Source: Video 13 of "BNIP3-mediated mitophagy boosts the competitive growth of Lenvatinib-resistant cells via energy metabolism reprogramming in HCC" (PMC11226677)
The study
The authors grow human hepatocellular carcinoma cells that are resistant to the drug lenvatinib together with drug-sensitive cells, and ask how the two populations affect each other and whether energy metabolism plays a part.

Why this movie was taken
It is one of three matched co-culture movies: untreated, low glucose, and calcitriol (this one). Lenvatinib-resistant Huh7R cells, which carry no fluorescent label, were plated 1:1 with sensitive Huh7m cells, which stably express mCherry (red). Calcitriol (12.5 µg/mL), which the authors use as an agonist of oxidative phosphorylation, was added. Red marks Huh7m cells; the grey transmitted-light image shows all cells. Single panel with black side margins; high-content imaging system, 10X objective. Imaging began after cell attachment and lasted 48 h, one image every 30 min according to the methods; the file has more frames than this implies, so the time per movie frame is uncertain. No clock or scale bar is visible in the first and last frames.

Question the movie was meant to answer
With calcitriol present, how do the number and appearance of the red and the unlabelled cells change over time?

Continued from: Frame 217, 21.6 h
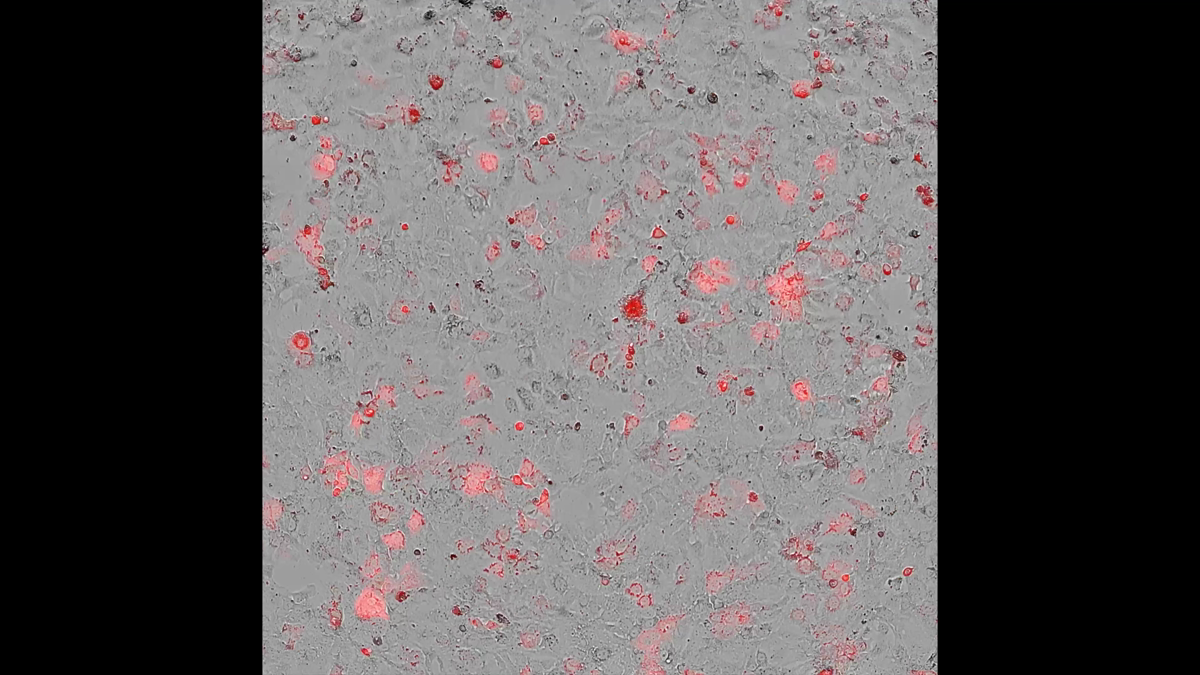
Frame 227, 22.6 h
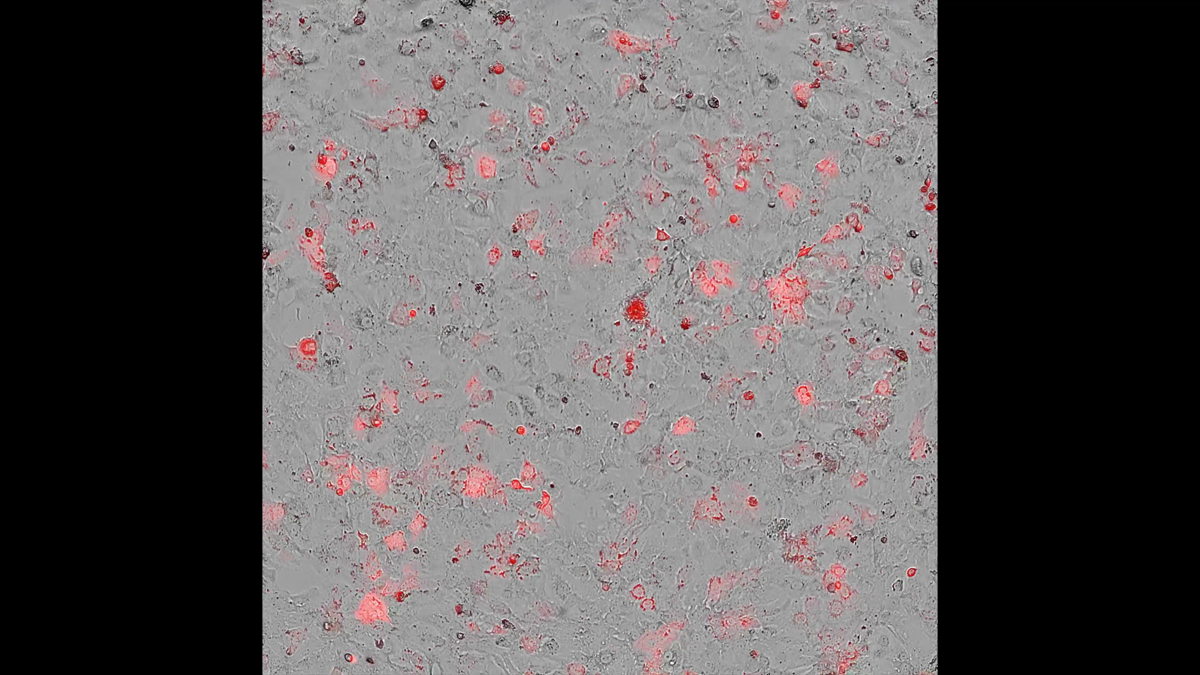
Both populations keep turning over inside the nearly closed sheet, with attached Huh7m cells remodelling while some rounded ones are lost. The very large Huh7m cells hold their places, so their adhesions remain stable. A round Huh7m cell at the far left swells slightly and becomes irregular by 22.6 h but stays bright and does not flatten, so it may be starting to bleb rather than re-adhering. Another, right of centre, opens into a dim, speckled patch with a small bright remnant by 22.1 h, and the remnant is gone by 22.6 h. Fragmentation and release of mCherry would explain this, though respreading while a second cell detached could look similar. A small, bright Huh7m body in the upper left also disappears, probably detaching.

Among unlabelled cells, a dark, granular cluster appears at lower right by 22.6 h, as expected for apoptotic blebbing. The dense, dark-edged Huh7m body called probably dying persists and keeps its mCherry, so its membrane has probably not ruptured. Death affects both populations, but this short stretch shows no selective loss. Changes come in half-hour steps, matching the stated imaging interval.

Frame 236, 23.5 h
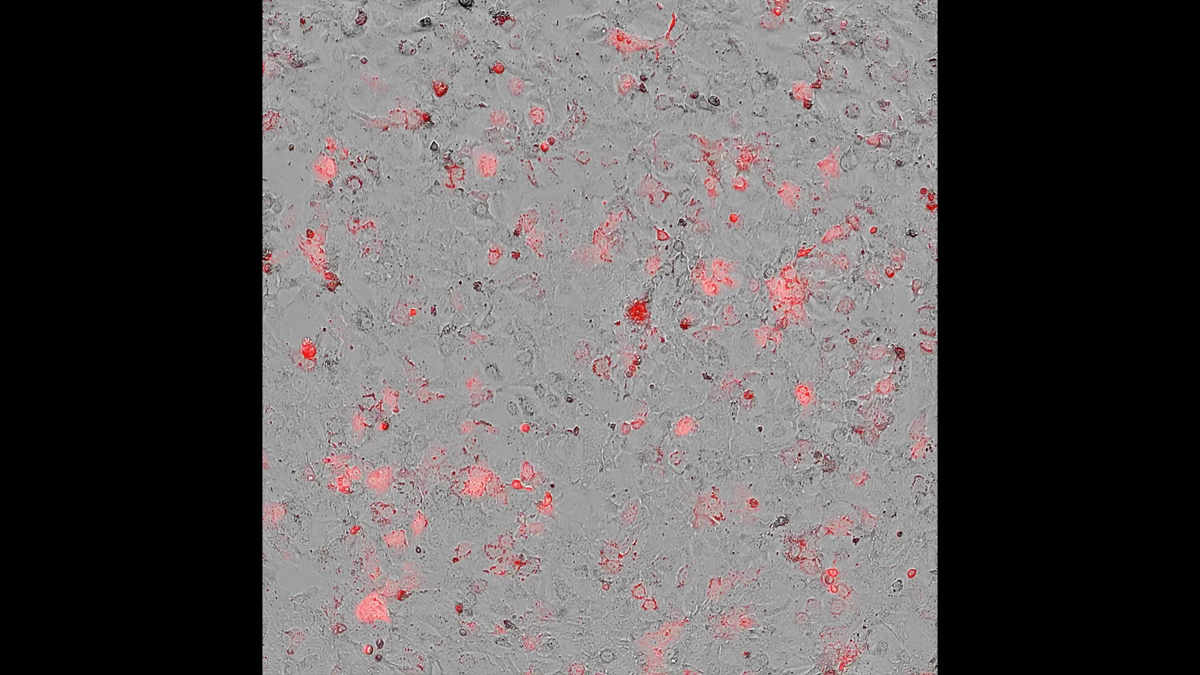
Rounded, weakly held cells are still being lost or displaced, while the broad Huh7m cells keep their footing in the sheet. The far-left Huh7m cell contracts into a dense, lumpy, strongly mCherry-positive body by 23.2 h; blebbing before death is likely, though mitotic rounding cannot be excluded.

Among unlabelled cells, the dark, granular cluster at lower right shrinks to a small, dense remnant, supporting apoptotic fragmentation with debris washing away. A dark, oval unlabelled cell near the right edge also disappears, through detachment or flattening. A round Huh7m body appears beside a neighbouring cell chain, probably shed from it, whereas an upper Huh7m cell keeps a thin process whose brighter mCherry suggests thickening or contraction.

The dense Huh7m body still retains mCherry. Losses again touch both populations, and this single step shows no clear division or selective calcitriol effect.

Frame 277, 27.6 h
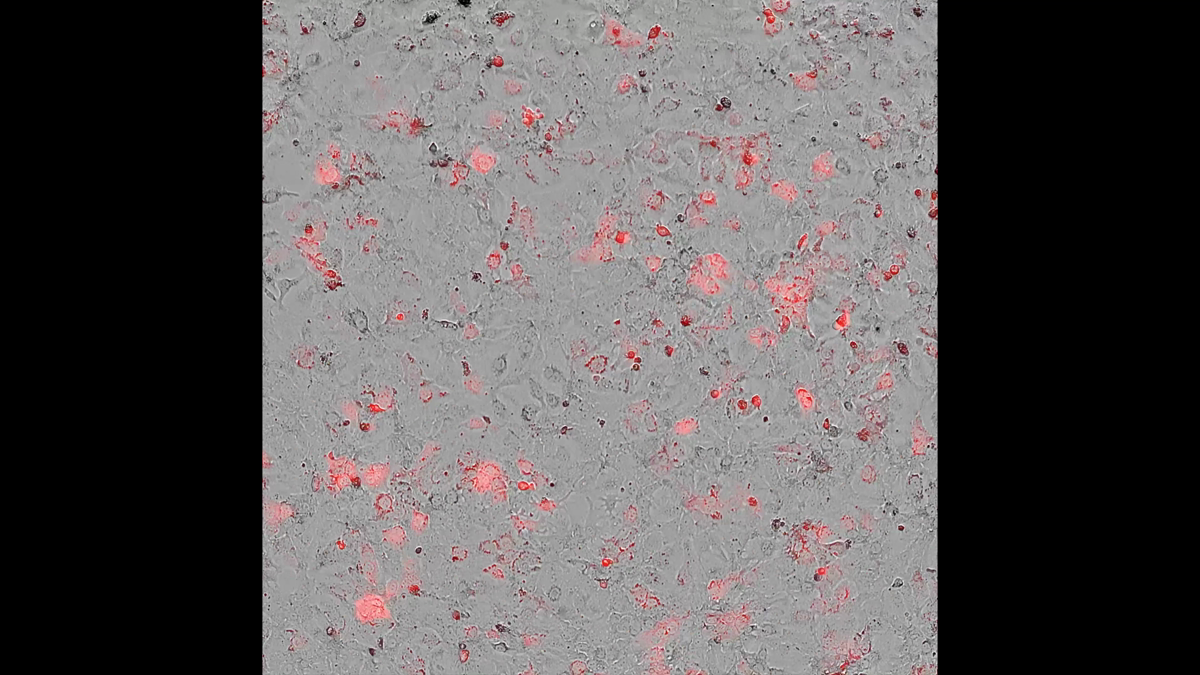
Weakly attached Huh7m cells are being cleared, and compact ones collect beside each other. The dense Huh7m body that I called probably dying keeps its mCherry through 26.5 h and is gone by 26.6 h. Such abrupt loss after long retention suggests detachment, though final membrane rupture could look the same. The lumpy far-left Huh7m body stays bright to 25.0 h and is gone by 25.1 h, leaving a dim, flat cell that could be a neighbour or a respread remnant.

Below the right-hand island, one compact Huh7m body becomes a touching pair by 25.6 h, and the two then move apart but stay round at 27.6 h. This resembles division, but the total mCherry there roughly doubles within an hour, whereas daughters only share what the mother had. A second body probably drifted in or rounded up alongside. Beside the island, a Huh7m cell newly bright by 24.0 h persists as a teardrop, probably still anchored.

The upper "process" shortens into a separate compact body, so it was probably a second, elongated cell. Some unlabelled cells at the left edge now look spindle-shaped, as expected for local retraction or migration. Most broad Huh7m cells persist, so selective collapse remains unproven.

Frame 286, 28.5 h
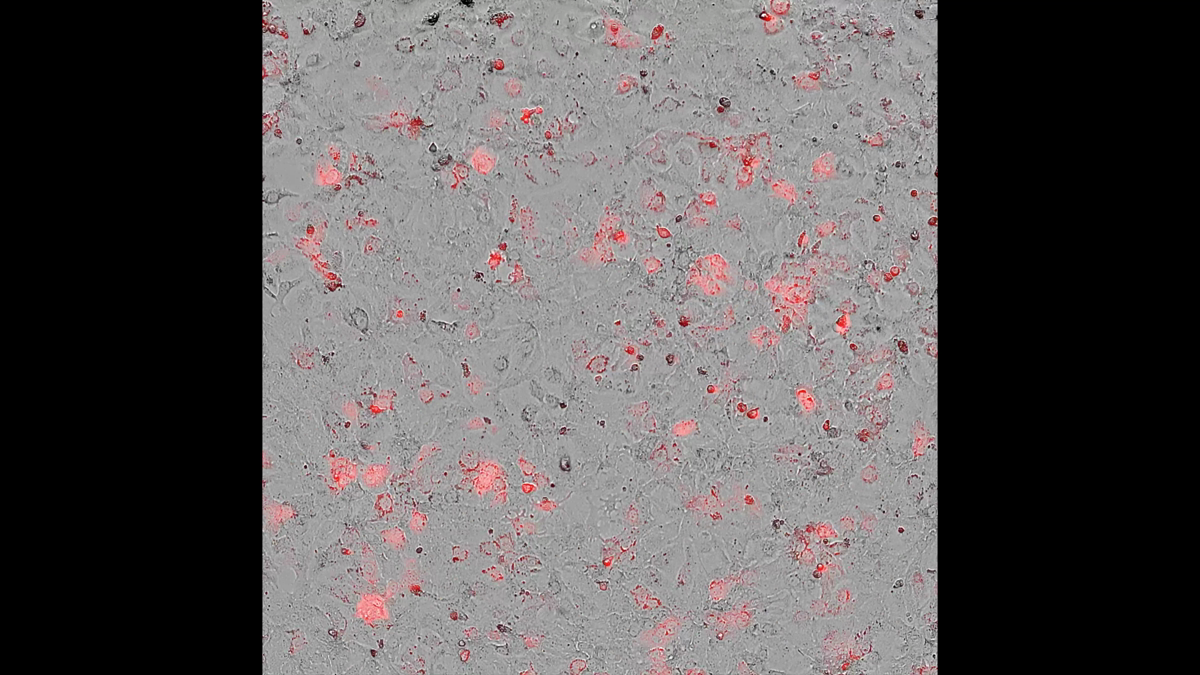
Some dying Huh7m cells now seem to lose membrane integrity in place. Below the right-hand island, a compact Huh7m body keeps its position but loses nearly all its mCherry, leaving a dark, granular remnant, and a smaller body nearby darkens similarly. Leakage of soluble mCherry through a ruptured membrane would explain this better than detachment, which should remove the body as well. It is probably late, secondary necrosis after apoptosis.

Other Huh7m cells contract. One left of centre becomes brighter and lobed, which could be early blebbing or loss of adhesion, while one in the lower-right cluster rounds up, either stressed or entering mitosis. The two compact bodies below the island move back into contact but stay round, as expected for loosely held cells jostling rather than daughters re-adhering.

A dark, oval unlabelled body appears left of centre below, either a cell rounding or one that drifted in. Everything changes in one step at 28.2 h. Broad Huh7m cells persist, so selective collapse is still not shown.

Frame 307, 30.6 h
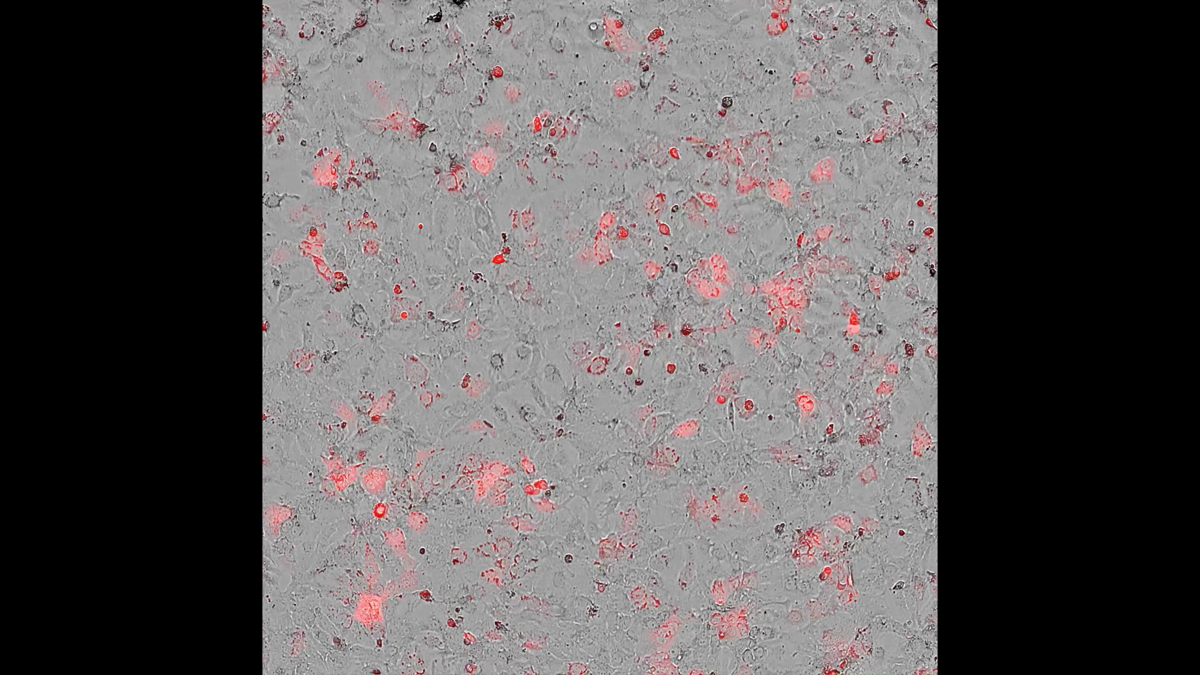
At least one Huh7m cell still completes mitosis in the crowded sheet. Near the upper right, a spread Huh7m cell becomes a bright ball by 29.6 h and a close pair by 30.2 h. The pair dims, as expected when daughters flatten after cytokinesis. Calcitriol has therefore not stopped division this late. A lower-left Huh7m cell rounds up by 30.6 h, perhaps for mitosis or from stress.

Other attachments are failing. In the upper island, a Huh7m cell contracts into a lumpy body at 28.8 h and leaves its place by 29.2 h, probably detaching. Of the two compact Huh7m bodies touching below the right-hand island, one is gone by 28.8 h and the other stays round, so the lost one was held only weakly. The dark, oval unlabelled body goes by 28.8 h, so it was more likely a drifting loose cell than one rounding in place.

Most broad Huh7m cells hold their ground, though one develops deep lobes, perhaps through contraction. Neither population clearly prevails.

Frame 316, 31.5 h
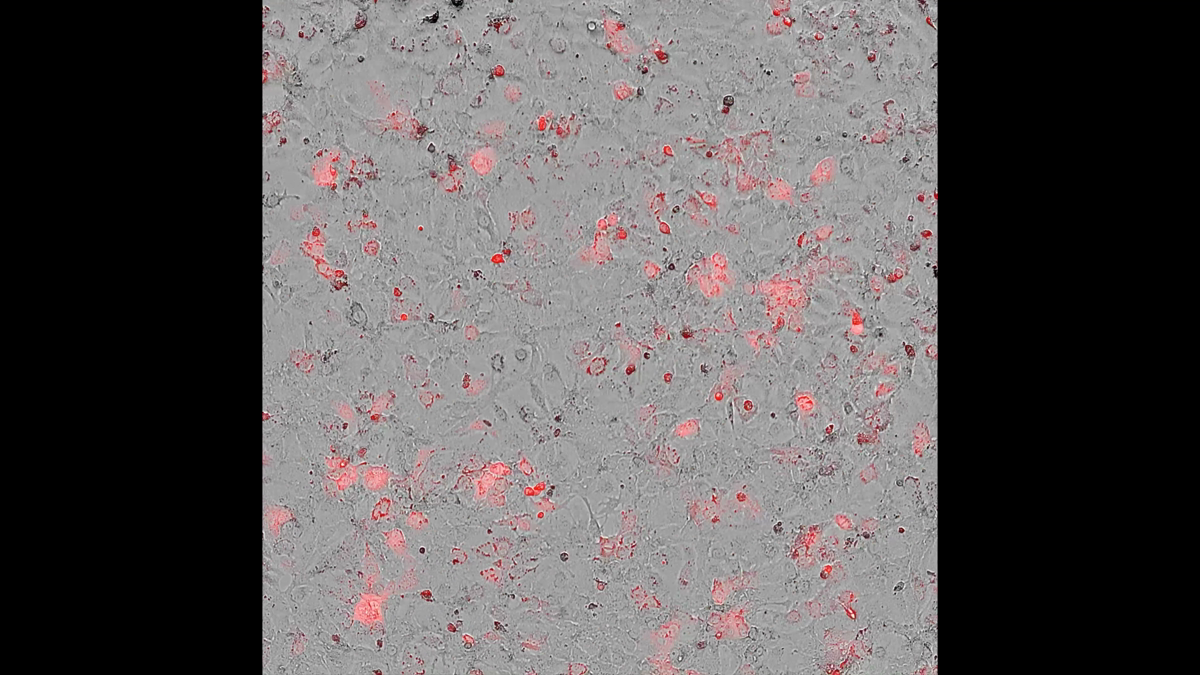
Huh7m cells are still cycling and reshaping while the broad Huh7m cells hold their ground. The lower-left Huh7m ball opens into two unequal lobes by 31.2 h, about one small cell apart and together holding most of the ball's mCherry. That fits cytokinesis followed by flattening, so its rounding was probably mitotic, although a single cell respreading around its nucleus could look similar. At the edge of the lower-left cluster, an elongated Huh7m cell draws into two bright, touching ends, which could be another division or blebbing. At lower right, another Huh7m cell contracts into a bright oval, either entering mitosis or weakening its adhesions.

Among unlabelled cells, one below centre now has a long, thin process, as expected when a cell migrates or its trailing edge retracts; it is probably Huh7R. Small, dark bodies are lost near some Huh7m cells, and a small Huh7m body appears beside the lower cluster, consistent with loose cells or debris drifting.

The changes occur in one step at 31.2 h, and neither population clearly gains ground.

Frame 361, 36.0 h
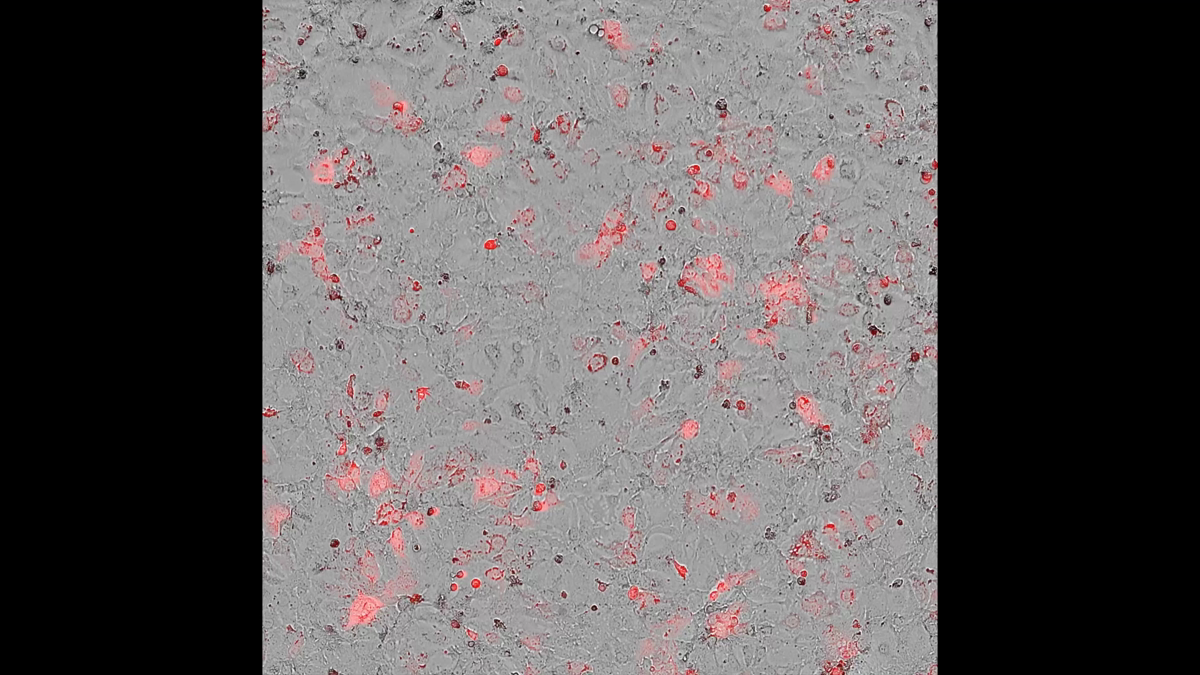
Some Huh7m cells recover their spread shape here while others contract or die, so adhesion is regained as well as lost. The deeply lobed Huh7m cell opens into a broad, rounded sheet by 36.0 h, its area growing by about a quarter, so its contraction was reversible. The lower-left pair of lobes closes into one flat patch by 32.1 h, so either the daughters spread against each other or cytokinesis was not completed. Near the lower edge, a large Huh7m cell gathers itself at 34.1 h, becomes cleft by 34.6 h and is dim and spread again at 35.1 h; a mitotic attempt would do this, but so would a passing contraction.

Among the granular Huh7m cells at lower left, bright compact bodies appear at 33.8 h and three unequal round bodies remain by 36.0 h. Division of more than one cell could explain this, but fragmentation or failed re-adhesion fits as well. Above them, a spread Huh7m cell contracts by 35.2 h and becomes star-shaped, probably as its edges retract while a few adhesions hold.

The bright body below the right-hand island is gone by 35.2 h, probably detached. A dark cluster beside a broad, bright-centred Huh7m cell suggests local death. Most broad Huh7m cells persist, so selective loss remains unproven.

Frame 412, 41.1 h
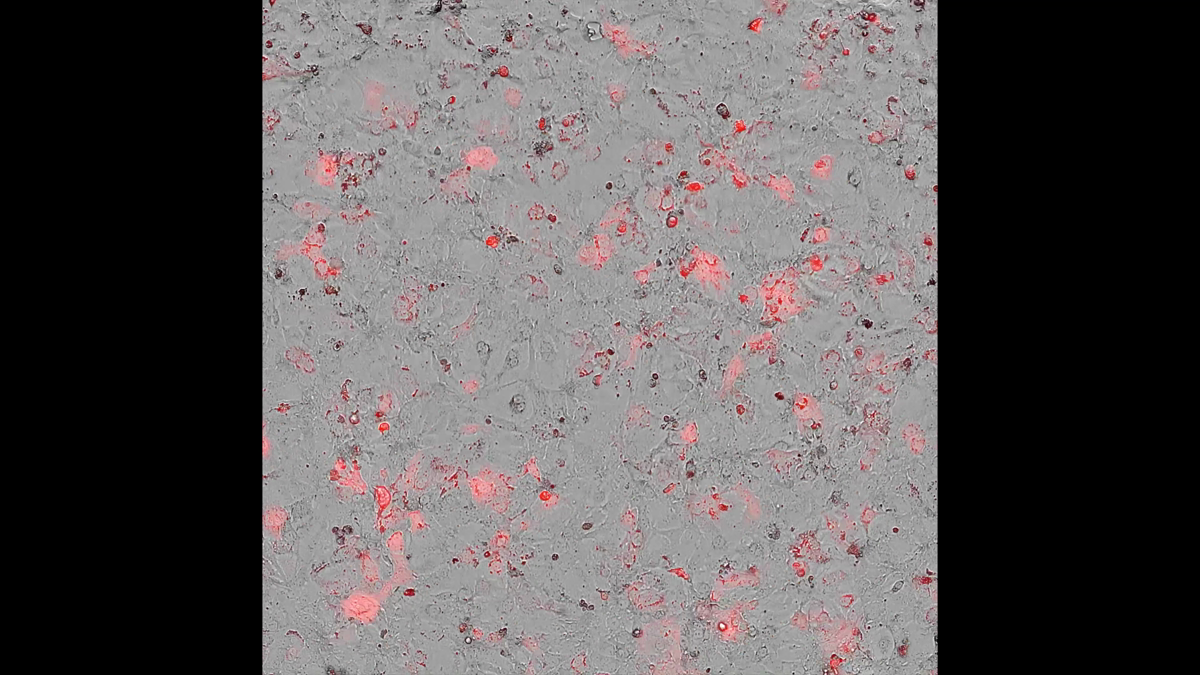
Weakly held Huh7m cells are now losing their last attachments, while broad ones stay anchored but contract. The star-shaped Huh7m cell is gone by 36.8 h, so its remaining adhesions probably failed. The three unequal bodies at lower left reduce to one, tethered by a thin strand at 38.6–39.4 h and gone by 40.2 h; this makes fragmentation or failed re-adhesion likelier than successful division. Loose cells also pass through: a large, very bright Huh7m body shows left of centre only at 37.6–38.5 h, and two unequal ones appear near the upper right at 37.6 h, one of which is gone by 40.1 h.

Near the centre, an oval Huh7m cell condenses by 39.6 h and leaves dim, granular pieces by 40.6 h, as expected for apoptosis. The once-lobed Huh7m cell narrows again from 37.7 h, so its recovery did not last. Another at lower left elongates, then contracts against its neighbours.

A dark cluster at far left enlarges after a loose pair appears nearby at 39.4 h, suggesting drifting cells collect there. Several well-spread unlabelled cells, probably Huh7R, keep their place left of centre. Huh7m losses are conspicuous, but unlabelled deaths are harder to see, so selective loss is not proven.

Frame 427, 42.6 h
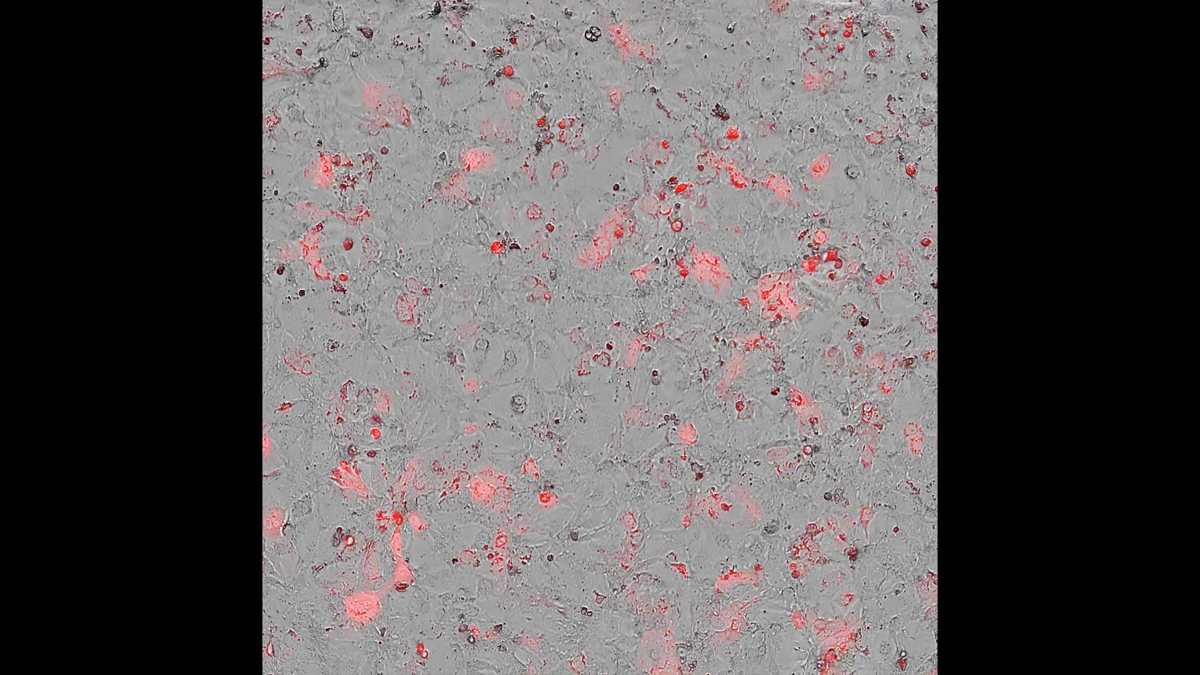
Huh7m cells at lower left are losing their hold, with cytoskeletal tension probably outpulling weakened adhesions. The bright oval Huh7m cell pressed against its neighbours leaves its site by 41.6 h, while a teardrop-shaped body with a thin tail appears just below. That body is probably the same cell on its last tether; it is gone by 42.1 h, leaving small mCherry-positive pieces behind. By 42.6 h the elongated Huh7m cell beside it narrows and largely retracts from the broad cell, which stays anchored.

Near the top, a compact Huh7m cell disappears by 42.1 h, probably detaching. In the right-hand island, round, dark-edged bodies collect around a compact Huh7m cell from 42.1 h, consistent with apoptotic blebbing or trapped loose cells.

Unlabelled cells are affected too: a dark, oval one in the upper right breaks into granular clumps by 42.6 h, probably through apoptosis. Spread unlabelled cells left of centre, probably Huh7R, remain intact. No clear division appears, but this short stretch cannot establish selective loss.

